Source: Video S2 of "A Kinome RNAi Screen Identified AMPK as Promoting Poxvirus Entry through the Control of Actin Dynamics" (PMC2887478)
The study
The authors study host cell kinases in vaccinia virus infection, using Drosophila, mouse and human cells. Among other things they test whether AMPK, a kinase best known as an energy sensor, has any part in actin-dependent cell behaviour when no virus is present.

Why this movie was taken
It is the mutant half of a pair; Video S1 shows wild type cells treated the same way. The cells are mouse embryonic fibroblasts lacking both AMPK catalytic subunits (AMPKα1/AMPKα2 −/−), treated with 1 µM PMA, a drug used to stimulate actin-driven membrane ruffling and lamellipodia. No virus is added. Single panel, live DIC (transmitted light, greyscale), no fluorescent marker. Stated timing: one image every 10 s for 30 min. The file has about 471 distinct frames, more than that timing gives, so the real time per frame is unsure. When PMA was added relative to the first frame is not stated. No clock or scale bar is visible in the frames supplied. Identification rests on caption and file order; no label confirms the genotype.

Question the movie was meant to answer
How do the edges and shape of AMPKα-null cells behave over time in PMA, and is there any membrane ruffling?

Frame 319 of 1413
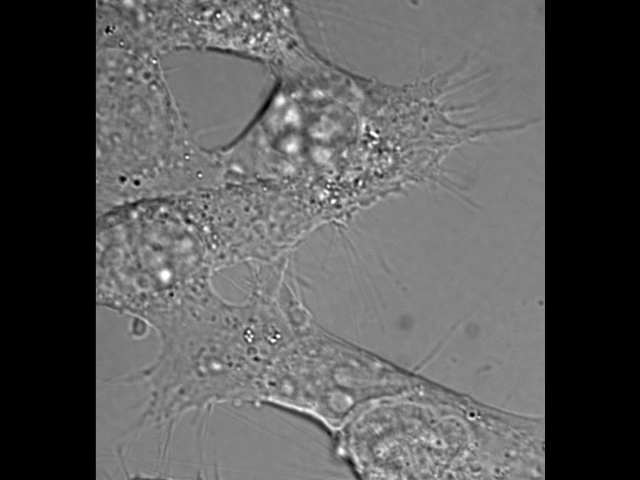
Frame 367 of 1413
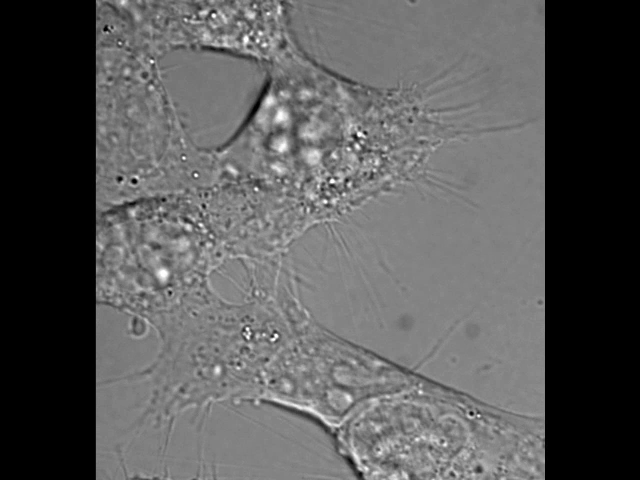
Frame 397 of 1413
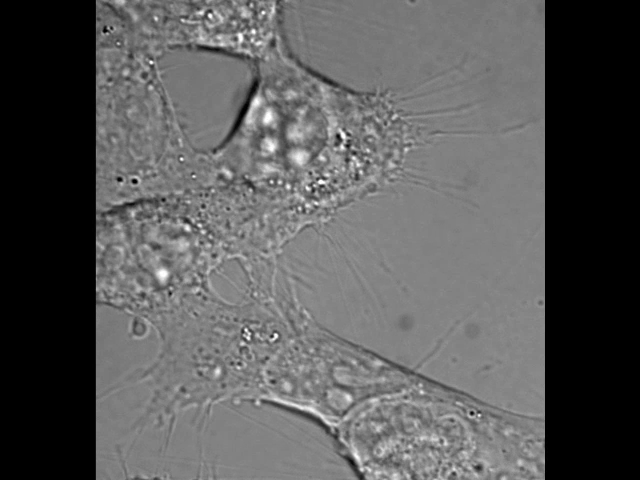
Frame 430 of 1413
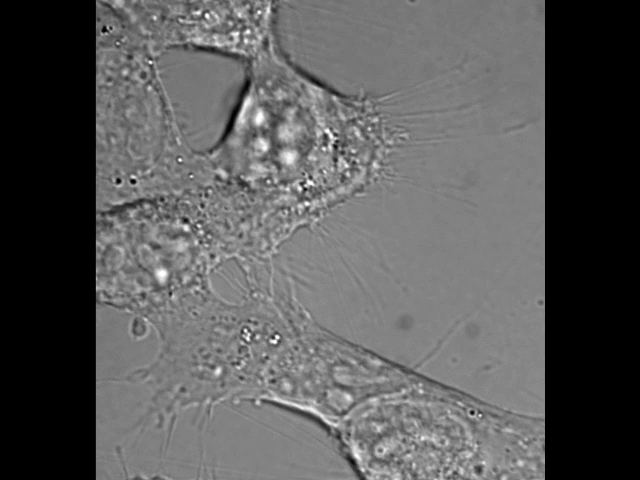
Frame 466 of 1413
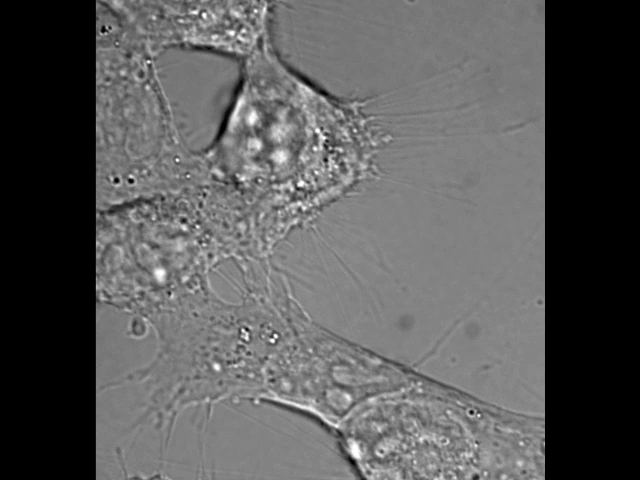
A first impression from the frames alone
Delayed surge of withdrawal that builds, peaks and decays smoothly while neighbours stay spread. Seen: the broad outer margin at frame 319 collapses toward the nucleus by frame 520, then slows. The margin travels about twice as far as the nucleus, and the granules move an intermediate distance. The lower and left-hand cells do not collapse. Inference: the gradient fits contraction or recoil against a weakly held outer end. The delay after the recording break could be a late PMA effect, progressive adhesion failure or coincidence. One cell cannot decide, and the cell was already withdrawing before the break.

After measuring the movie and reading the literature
One mutant cell abruptly pulls in its edge
In a film described as showing quiet, non-ruffling mutant cells, one of five cells drifts slowly for a while and then pulls in its broad free edge in a single burst, leaving thin tethers behind, while the other four stay spread; this looks like an ordinary retraction, and neither the mutation nor the drug is shown to cause it.

The tests that would settle the cause cannot be run here: there is no untreated or rescued film, no adhesion or myosin marker, and only one cell does this. The movement itself is well measured.

One of five cells in the field withdraws in a surge. Its nucleus creeps at about 0.2 px per image, accelerates from about frame 304, peaks at 1.34 at frame 385 and is back to its earlier pace by about frame 538. Debris on the glass moves 1.3 px over the event. From frame 319 to 520 the margin moves 73-86 px and the nucleus 47 px, a ratio nearer 1.7 than two. Displacement rises almost linearly across the cell, so it shifts and compresses as one connected body. The decay has a shoulder and later bumps, so 'smooth' is generous.

The other four cells do not collapse: landmarks move 2-10 px, except a patch of the top cell by the junction, which moves 21 px with peak speed at frame 382. That patch is probably being pulled.

The fibres left behind and the final spindle between two poles fit ordinary fibroblast retraction. I first took the parting of the long right-hand tether as a possible release. Its contrast fades at frames 391-406, long after onset, so it is a consequence or bystander. Gradual build-up also speaks against one sudden recoil. Unseen peeling and active contraction both remain open.

The drug link is weak. Imaging began before PMA, and breaks after 19 images here and 18 in the wild type film probably mark its addition. But the cell was withdrawing at the same speed before the break, and the surge came about 82 images later, roughly 14 min at 10 s per image or 5 min if the film spans 30 min. The wild type film shows ruffling and no collapse by eye, but it is a different field of mostly edges, and tracking there was partly unreliable.

The paper does not report the event. Its caption says the cells were quiescent without ruffling. No ruffling is fair; quiescent is wrong for this one cell. Its fixed images are mixed: null cells in PMA are spread in Fig 7A and slender in Fig 7B.

Abrupt fibroblast retraction, and contractile rounding that leaves fibres after adhesion loss, are already known. What remains is one more example, useful mainly as a caution about the caption. Counting such events in wild type, null and rescued cells, with and without PMA, would test anything wider.

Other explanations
1. Active contraction pulse, about 35%, overlapping the best description. For: gradual acceleration, cell-wide synchrony, pull on the top cell, tether parting late. Against: no myosin marker; progressive peeling fits equally.
2. Delayed PMA effect, about 15%. For: imaging ran before and after PMA; a break after 19 images here and 18 in Video S1, where a floating object then drifts through, suggests the addition. Against: same drift speed before and after the break; onset some 82 images later; 0 of 4 neighbours collapsed; no untreated film.
3. AMPK-null weakness in holding or renewing the margin, about 15%. For: no lamellipodium re-forms; in Fig 7B the PMA-treated null cells are slender with concave edges, like this cell's end shape. Against: 4 of 5 null cells here stay spread; in Fig 7A PMA-treated null cells remain spread; Fig 7B has no untreated partner.
4. Directed migration left, about 10%. Against: left edge is a dark concave arc with no lamellipodium.
5. Mitotic rounding or death, under 5%. Against: nuclear bodies stay visible to the end; no division seen.
6. Drift, focus or splice, under 2%.
Figures overlap and need not sum to 100.

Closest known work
Nearest: PMC10165398 (passages opened). HeLa cells partly detached with Accutase round up over 15 min, leave retraction fibres, and need ROCK and actin. Same: withdrawal with fibres. Differs: enzyme-triggered, whole cell. Left as new: only one further example, in an AMPK-null MEF in PMA, with a measured speed curve.
PMC10881163 (passages opened): fibroblasts show irregular, abrupt retractions; mesenchymal tail release often looks passive. Same kind of event; no AMPK or PMA.
PMC2684528 (passages opened): weak nascent adhesions cause edge shrinkage. Different gene, many cells.
PMC6635457 (passages opened): PMA drives MYPT1 phosphorylation through ERK/RSK; MEK or RSK inhibition lowers edge retraction velocity in Cos7. A possible route only.
PMC4714978 (passages opened): AMPK inhibitors impair contractile stress fibres and enlarge cells, the opposite of collapse.
PMC7109629 and PMC3405105: search results only, not opened.

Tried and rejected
Tether parting as the trigger: rejected for the visible tether, since contrast drops about 28 images or more after onset. 'Neighbours hardly move': narrowed, since a top-cell patch moves 21 px. Drift, focus and splice. Lag of nucleus behind margin: none resolved, but the correlation peak is broad. Margin segmentation: first version stuck on the image border, second jumped on thin processes, so tracked points were used. Lower-left empty area: noisy, 13.1-15.6 thousand px, no surge. First lower-nucleus track gave no data; repeated successfully. Chain tracking in Video S1 unreliable, correlations down to 0.2; direct matching held for one dot and one arm tip. Searches for AMPK/integrin and PMA-induced collapse gave no direct match; not proof of absence.

